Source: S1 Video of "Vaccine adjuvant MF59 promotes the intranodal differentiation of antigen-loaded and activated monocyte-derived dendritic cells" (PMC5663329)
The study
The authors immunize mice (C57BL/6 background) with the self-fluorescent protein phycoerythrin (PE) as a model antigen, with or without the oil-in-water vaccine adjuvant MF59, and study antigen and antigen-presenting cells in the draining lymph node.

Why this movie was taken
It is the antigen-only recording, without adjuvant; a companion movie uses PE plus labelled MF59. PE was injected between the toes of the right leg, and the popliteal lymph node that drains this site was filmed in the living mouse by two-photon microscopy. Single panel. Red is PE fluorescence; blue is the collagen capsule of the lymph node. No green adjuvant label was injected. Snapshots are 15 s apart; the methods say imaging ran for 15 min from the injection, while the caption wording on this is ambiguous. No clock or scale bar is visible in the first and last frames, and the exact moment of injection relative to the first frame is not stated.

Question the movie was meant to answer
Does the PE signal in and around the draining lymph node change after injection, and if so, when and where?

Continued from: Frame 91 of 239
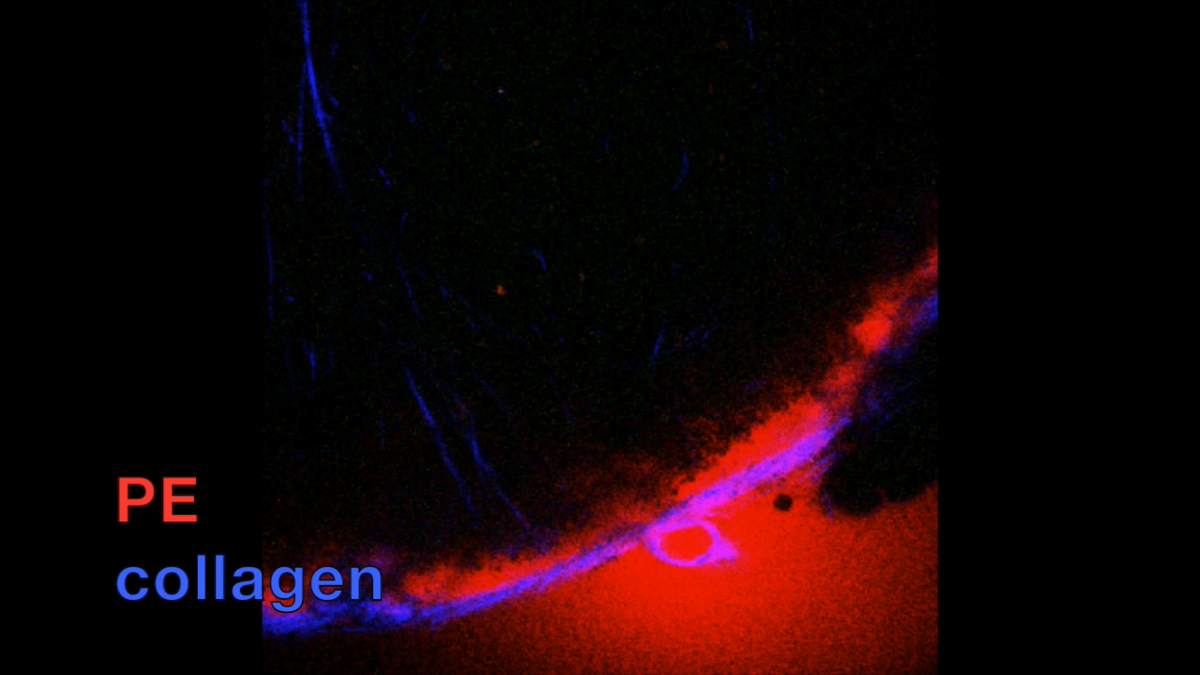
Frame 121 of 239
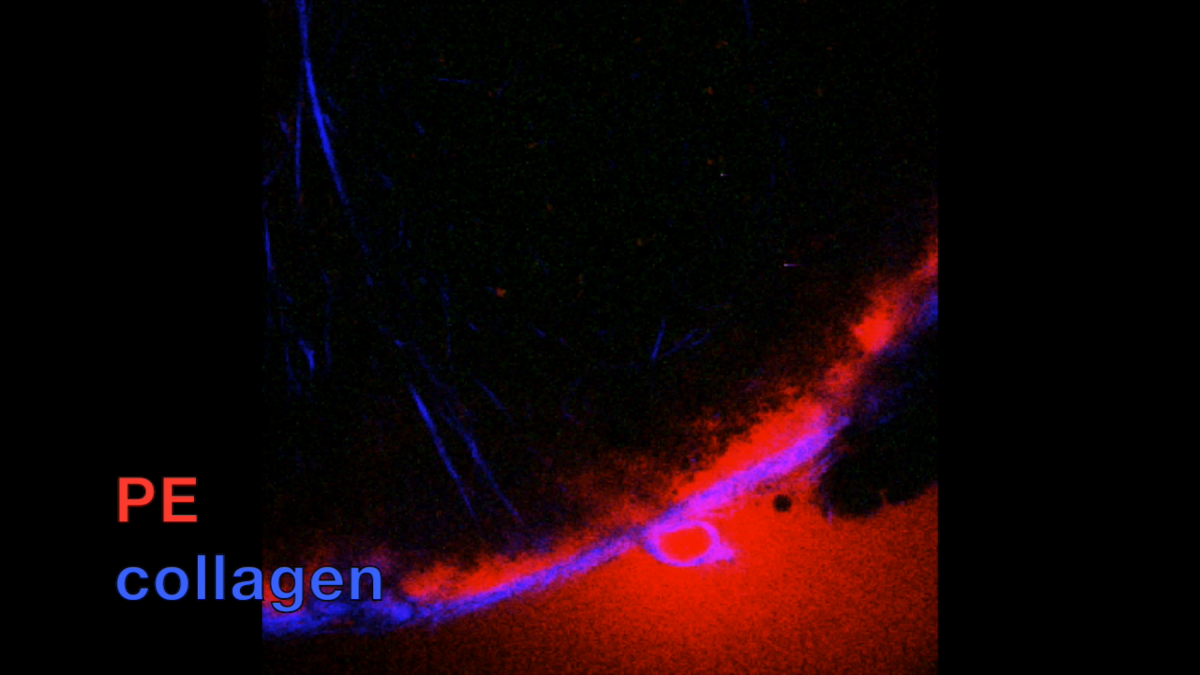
PE is now working its way between cells along the inner edge of the sinus. Over two successive steps, the fringe past the dense band becomes brighter and more lace-like, with PE outlining small, dark, cell-sized gaps. This looks like protein in the spaces around cells rather than inside them, probably at the sinus floor and perhaps in the outermost cortex. The fringe's texture makes pure out-of-focus glow less likely than I suggested earlier. However, the inner collagen fibres shift again, so a slightly different cut through the sloping sinus floor could still contribute, even though the lymphatic and the round gap nearly keep their outlines.

The PE-rich patch beside the fat-like pocket enlarges a little more, while the stretch linking it to the main band fills only slightly. Outside the node, the halo has begun to even out: PE near the lymphatic dips by several per cent while the farthest tissue still creeps up. Supply to the tissue around the vessel has probably fallen below outward spread and drainage. The deeper cortex remains dark, with no PE-filled cells or conduit-like strands.

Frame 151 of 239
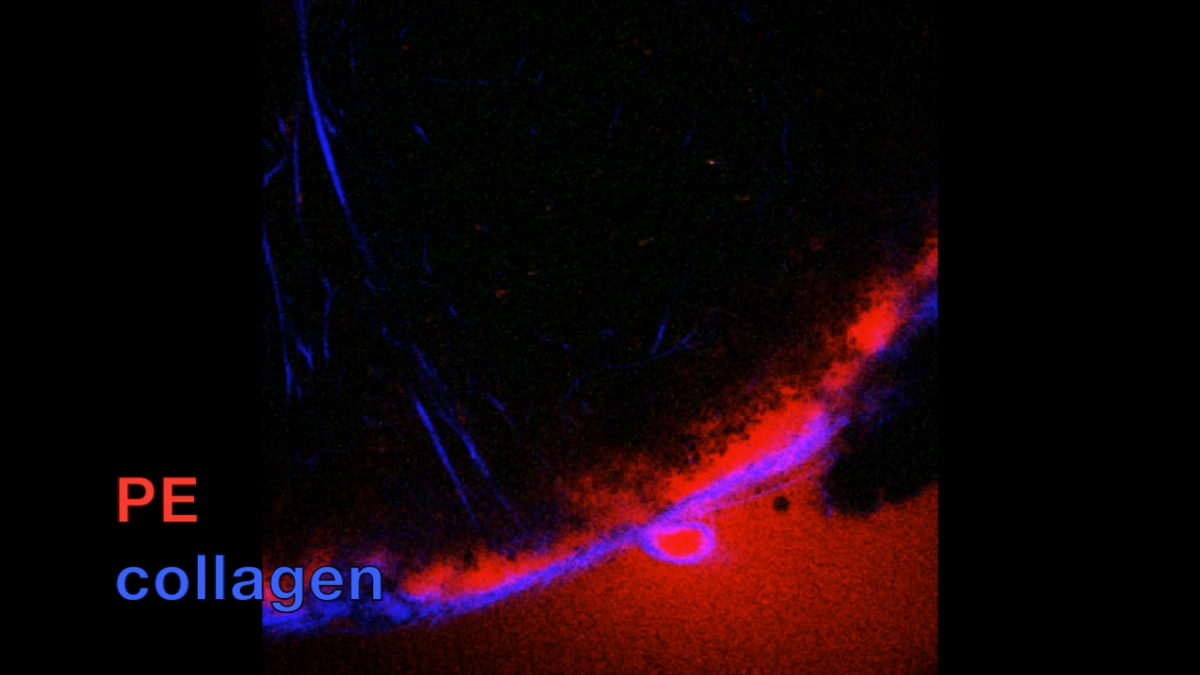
PE in the tissue outside the node goes on evening out while PE along the sinus keeps spreading between cells. Over two successive steps, tissue near the lymphatic loses about a quarter of its signal but the far outskirts lose less than a tenth, as expected if leakage slows and PE diffuses away. The lumen stays bright and now stands out from the tissue, so the vessel still holds concentrated PE. However, the lumen looks smaller, its collagen spur has gone and a thin collagen strand has appeared beside it, so the cut has shifted, and the smaller lumen need not mean less distension.

Inside, the fringe becomes broader and more lace-like, including beside the patch near the fat-like pocket. This favours PE percolating around cells at the sinus floor or outermost cortex, though the focal shift could contribute.

Beyond the fringe, a faint cell-sized spot has appeared in the PE signal only, unlike the autofluorescent specks. It may be a cell with PE on or in it that has come into focus. The rest of the deeper cortex remains dark.

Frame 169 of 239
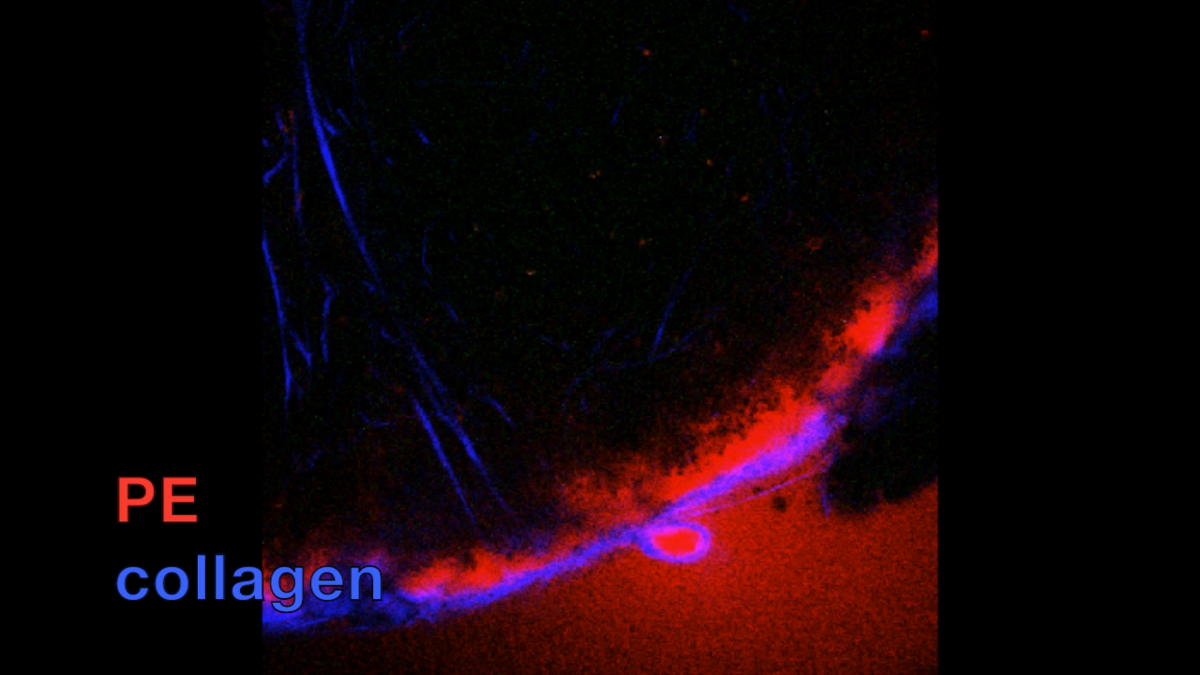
PE along the sinus beside the fat-like pocket now visibly surrounds cells. In a single step, the bright patch there becomes longer and reveals small, round, dark gaps within it and at its inner edge. These are probably cells bathed in PE that have not taken it up, such as lymphocytes or sinus cells. This weakens my earlier suggestion that the patch is a cluster of PE-loaded cells and favours a PE-filled sinus segment. Elsewhere the lacy fringe keeps roughly the same reach.

Just beyond the fringe, the PE-only spot brightens and shows as a small ring, as a cell would if PE coated its surface or filled its cytoplasm around a dark nucleus. It is a candidate for antigen capture, although better focus could also sharpen it.

The halo outside dims slightly further, with no clear brightening at its outskirts. PE may be draining or spreading out of the plane, so lateral evening-out is not the whole story, while the lymphatic lumen still holds bright PE. The plane has shifted again: the round gap blurs and lightens, so part of the patch's new detail and the dimming may come from a different cut.

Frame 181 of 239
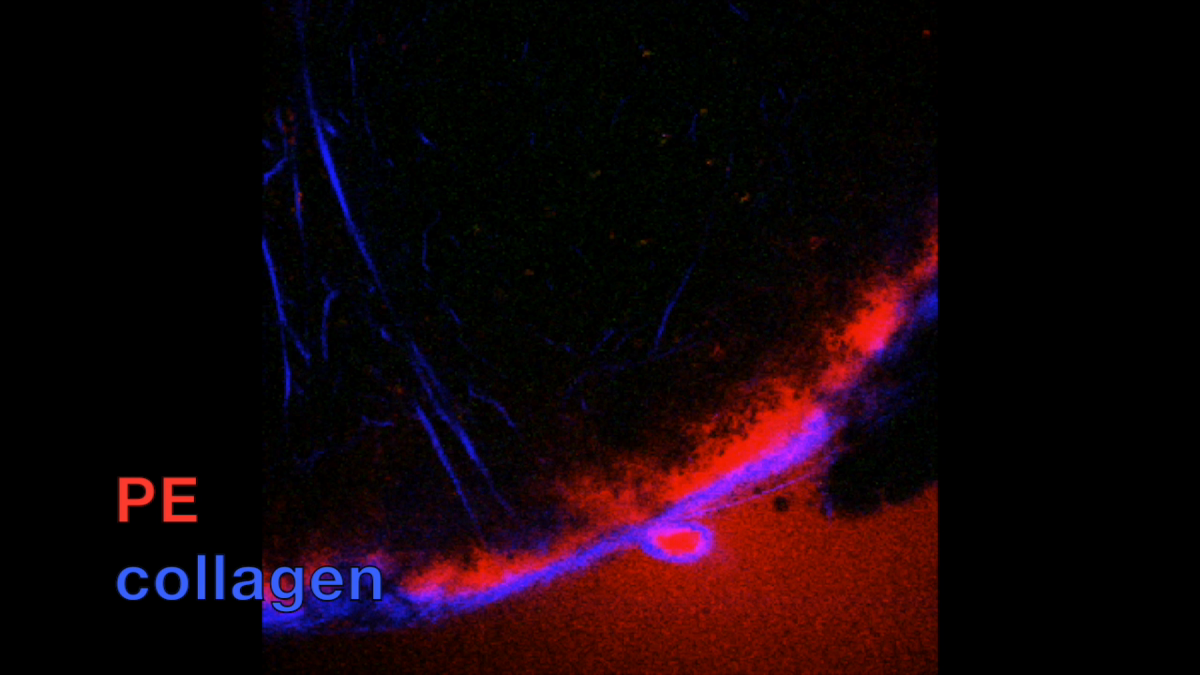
The tissue outside the node keeps losing PE slowly while the sinus stays brightly filled, so supply to that tissue has probably fallen below loss by drainage or spread. Over this single step, the halo dims slightly again. The round gap regains its sharp edge, so the plane has partly shifted back yet the dimming continues; that makes my focal explanation for it less likely. Photobleaching by repeated scanning remains possible, because the saturated sinus and vessel could hide a similar loss.

In the lymphatic, the clear lumen narrows as the collagen collar shows thicker on its inner side, while the collar keeps its outer size. The PE in its centre stays at the top of the display range, so nothing here shows that incoming lymph is becoming more dilute; a different cut through the vessel or a narrower lumen fits as well.

Beside the fat-like pocket, the patch keeps its cell-sized gaps despite the refocus, supporting PE-bathed cells that exclude it. The lacy fringe is a little crisper without clearly reaching further, and most of the deeper cortex remains dark.

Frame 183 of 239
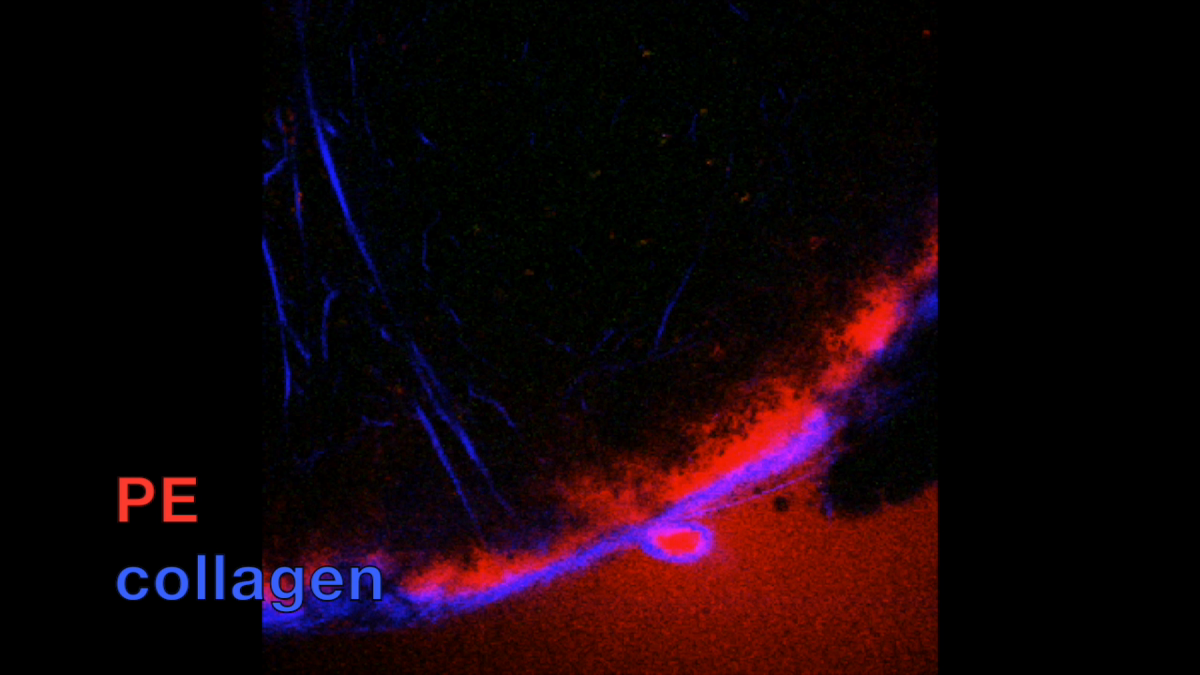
The node shows no new event: PE still fills the sinus, the lacy fringe and the lymphatic lumen, the halo outside has not dimmed further, and most of the deeper cortex is dark. The cell-sized gaps and background grain repeat, so this is probably the same snapshot held on screen. It cannot show that PE loss from the outer tissue has stopped, or how long sinus cells or the sinus floor hold PE. The dense part of the sinus is probably saturated and could lose some PE unseen.

In the held view, PE and capsule collagen overlap in a wide strip between the lymphatic and the fat-like pocket. The capsule is probably cut obliquely there, with PE-filled sinus just above or below it. PE seeping between the collagen fibres, or a lymphatic crossing the capsule, is also possible, but no open channel is resolved.

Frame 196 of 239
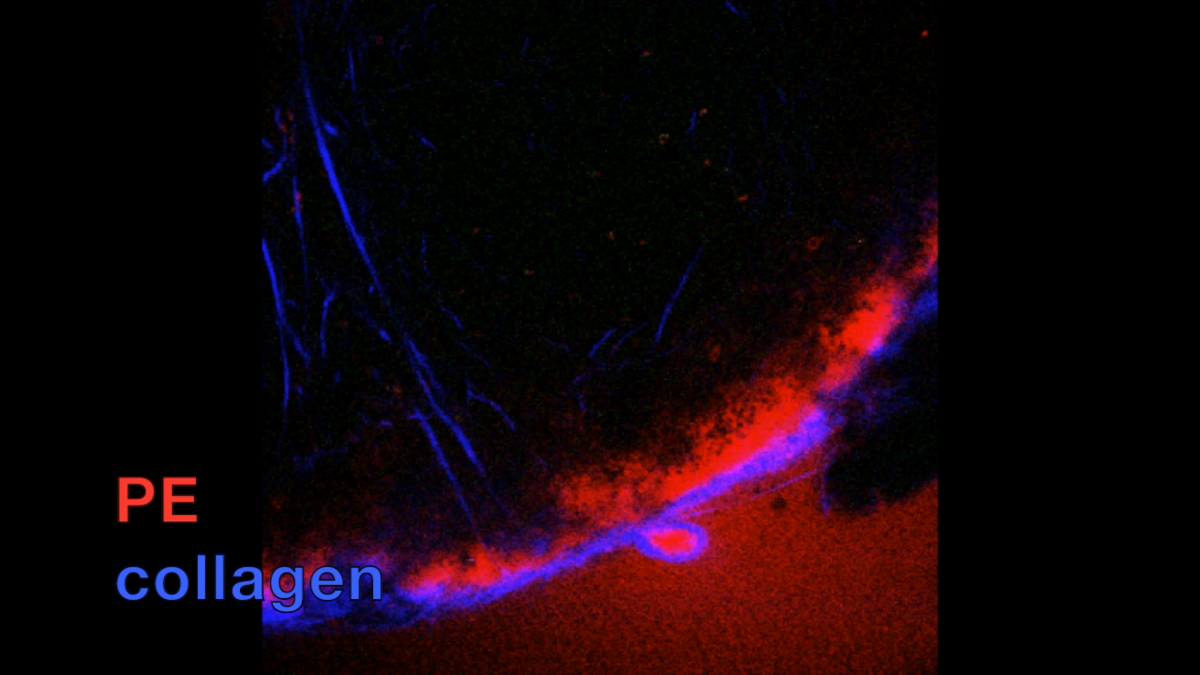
PE is filling more of the spaces between cells along the inner side of the sinus. In this single step, the lacy fringe gains about a fifth in signal and becomes denser next to the lymphatic, while small dark gaps, probably cells that exclude PE, remain scattered through it. Its inward reach barely changes, so PE is probably percolating around cells at the sinus floor or outermost cortex. A focal shift, seen as the round gap blurs and inner collagen sharpens, could explain some of the gain.

The tissue outside goes on dimming at much the same pace. Because the fringe brightens in the same scan, bleaching or a general loss of signal is unlikely to be the whole cause. The lymphatic's clear lumen narrows again, but its centre stays saturated, so falling PE delivery cannot be read from it.

The ring just beyond the fringe is now crisp, and a second cell-sized spot nearby has also been brightening. Both appear in the PE signal alone, unlike the autofluorescent specks seen before PE arrived, so they are probably cells carrying PE, perhaps macrophages, dendritic cells or B cells. Coming into focus could account for some of the gain.

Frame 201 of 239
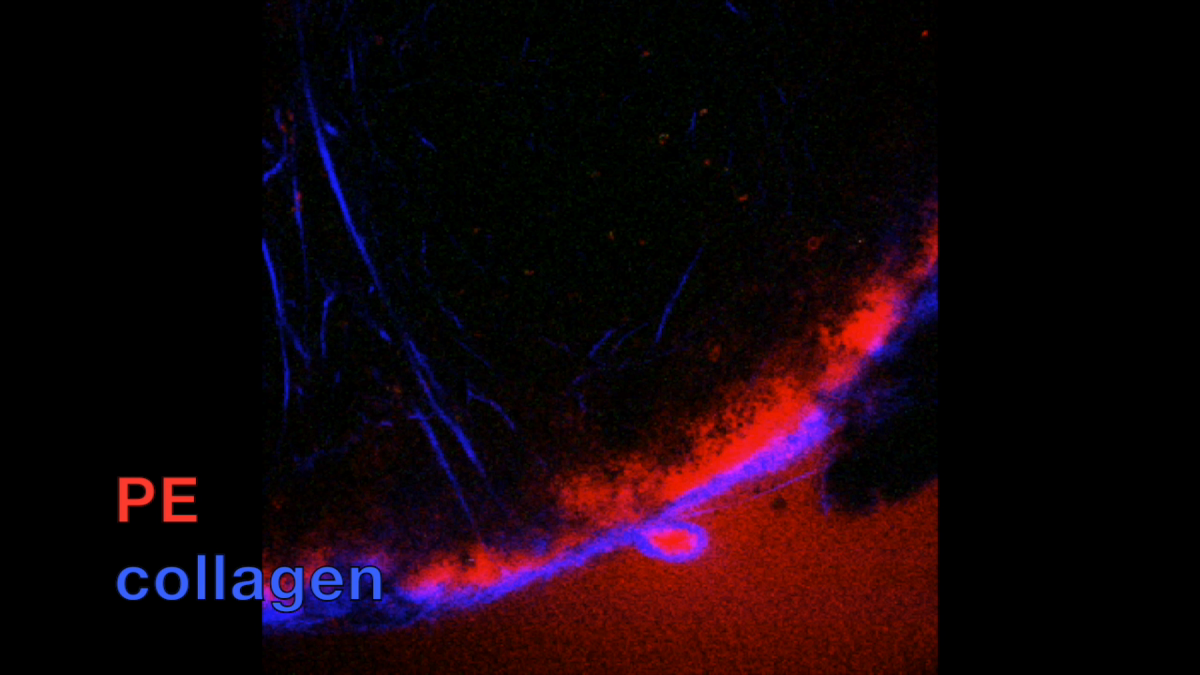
The node shows no new event: PE still fills the sinus, the lacy fringe and the lymphatic lumen, and the deeper cortex stays dark. The cell-sized gaps and background grain repeat, so this is probably the same snapshot held on screen. It cannot show that PE has stopped percolating between cells, or that the unstained cells resist uptake for any longer.

The held view does bear on where lymph may enter. The lymphatic's collagen collar merges with the capsule, and just inside that junction some collagen signal overlaps the PE fringe. This would fit an afferent vessel crossing the capsule near this plane, but an obliquely cut capsule would look similar, and no open channel is resolved. PE is also uneven along the sinus, thinning to one side of the junction before a brighter patch, perhaps because the sinus is narrower or cut differently there.

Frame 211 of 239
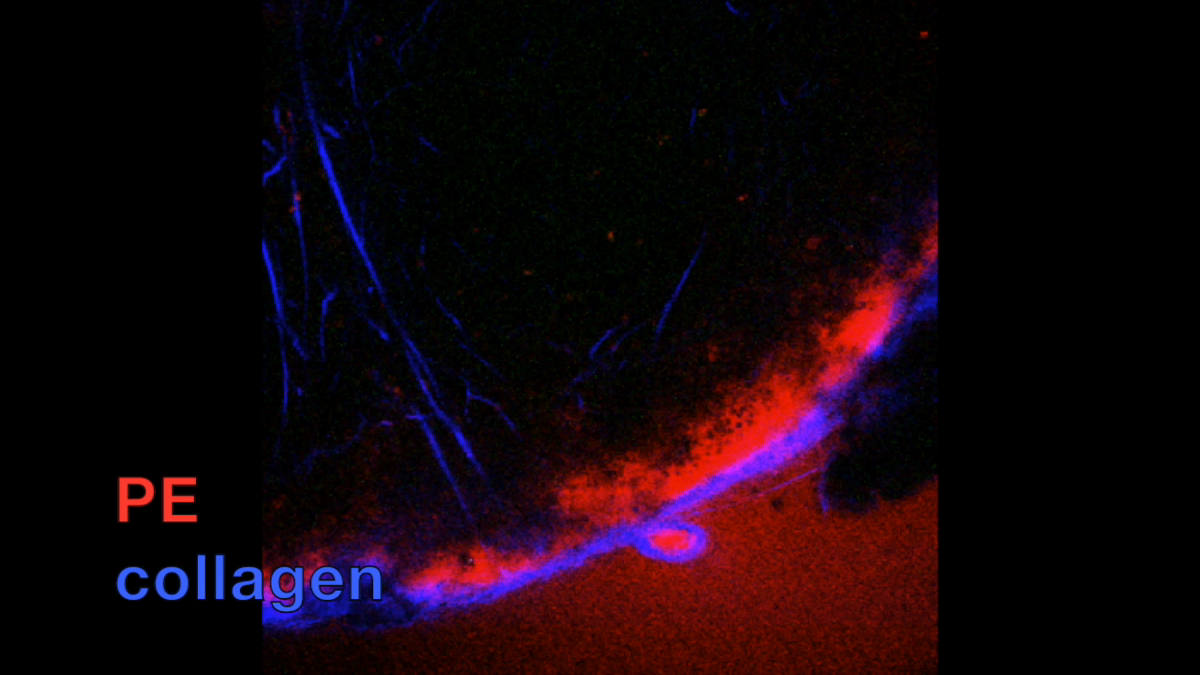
PE stays concentrated in the sinus and in the spaces between cells along its inner side, where the fringe fills in a little more. In this single step, the lymphatic's clear lumen shrinks again inside a collar of nearly unchanged outer size. Its centre is still saturated, so dilution of PE in the incoming lymph cannot be told from a narrower lumen or a slightly different cut through the vessel. The tissue outside dims by just under a tenth, so slow loss is continuing.

Within the fringe, the dark gaps appear rounder and more separate, which supports individual cells bathed in PE that have not visibly taken it up. The fringe reaches hardly further inward, and the cortex well beyond it stays dark.

The focus has shifted: the round gap outside shrinks and blurs, and the ring-shaped cell just beyond the fringe loses its dark centre. That cell stays in place and is about as bright as before, so it has probably been cut at a different level rather than migrating or losing PE.

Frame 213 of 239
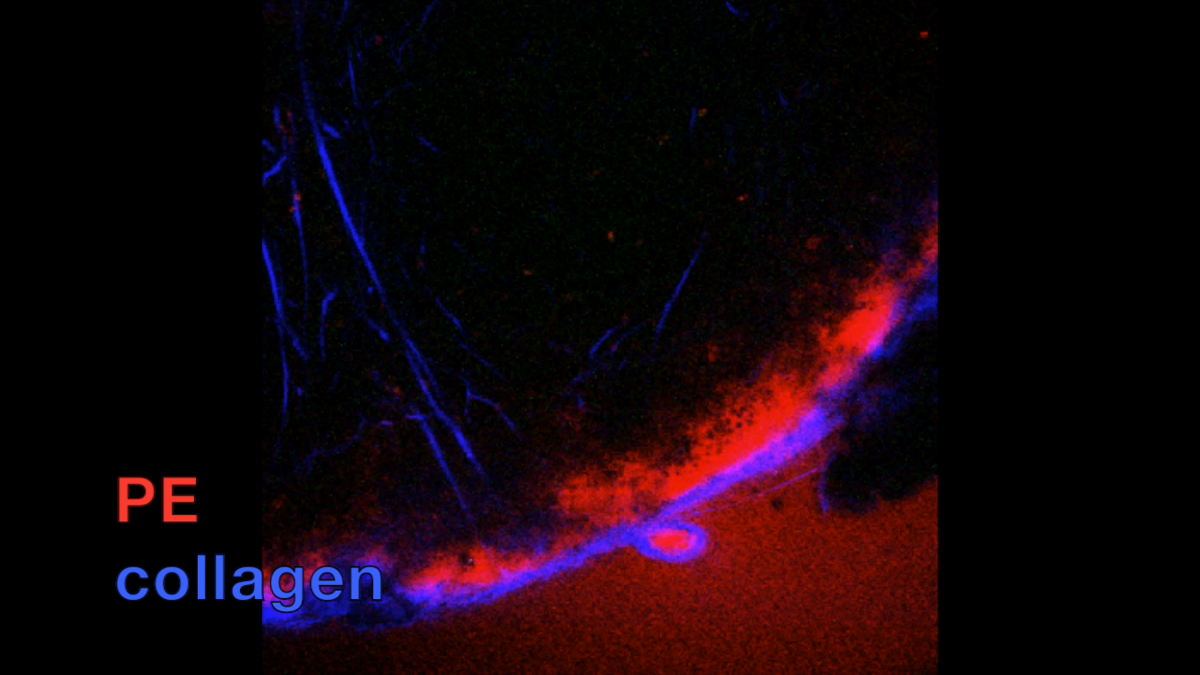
The node shows no new event: PE still fills the sinus, the fringe of cell-sized gaps and the lymphatic lumen, and the tissue outside keeps the same even, weaker signal. The background grain repeats, so this is probably the same snapshot held on screen. It cannot show that PE loss outside has paused or that the fringe has stopped advancing.

The held view does suggest how the sinus is organised. PE is nearly unbroken against the capsule between the lymphatic and the fat-like pocket, while most dark gaps lie on the inner side, as expected if open, lymph-filled sinus gives way to a cell-crowded floor or outermost cortex. Saturation next to the capsule could hide cells there, however.

The faint cell-sized spots just beyond the fringe show in the PE signal alone, whereas autofluorescent specks appear in more than one channel. PE on or in a few cells is therefore the likelier reading, but a still view cannot show whether they have taken it up.

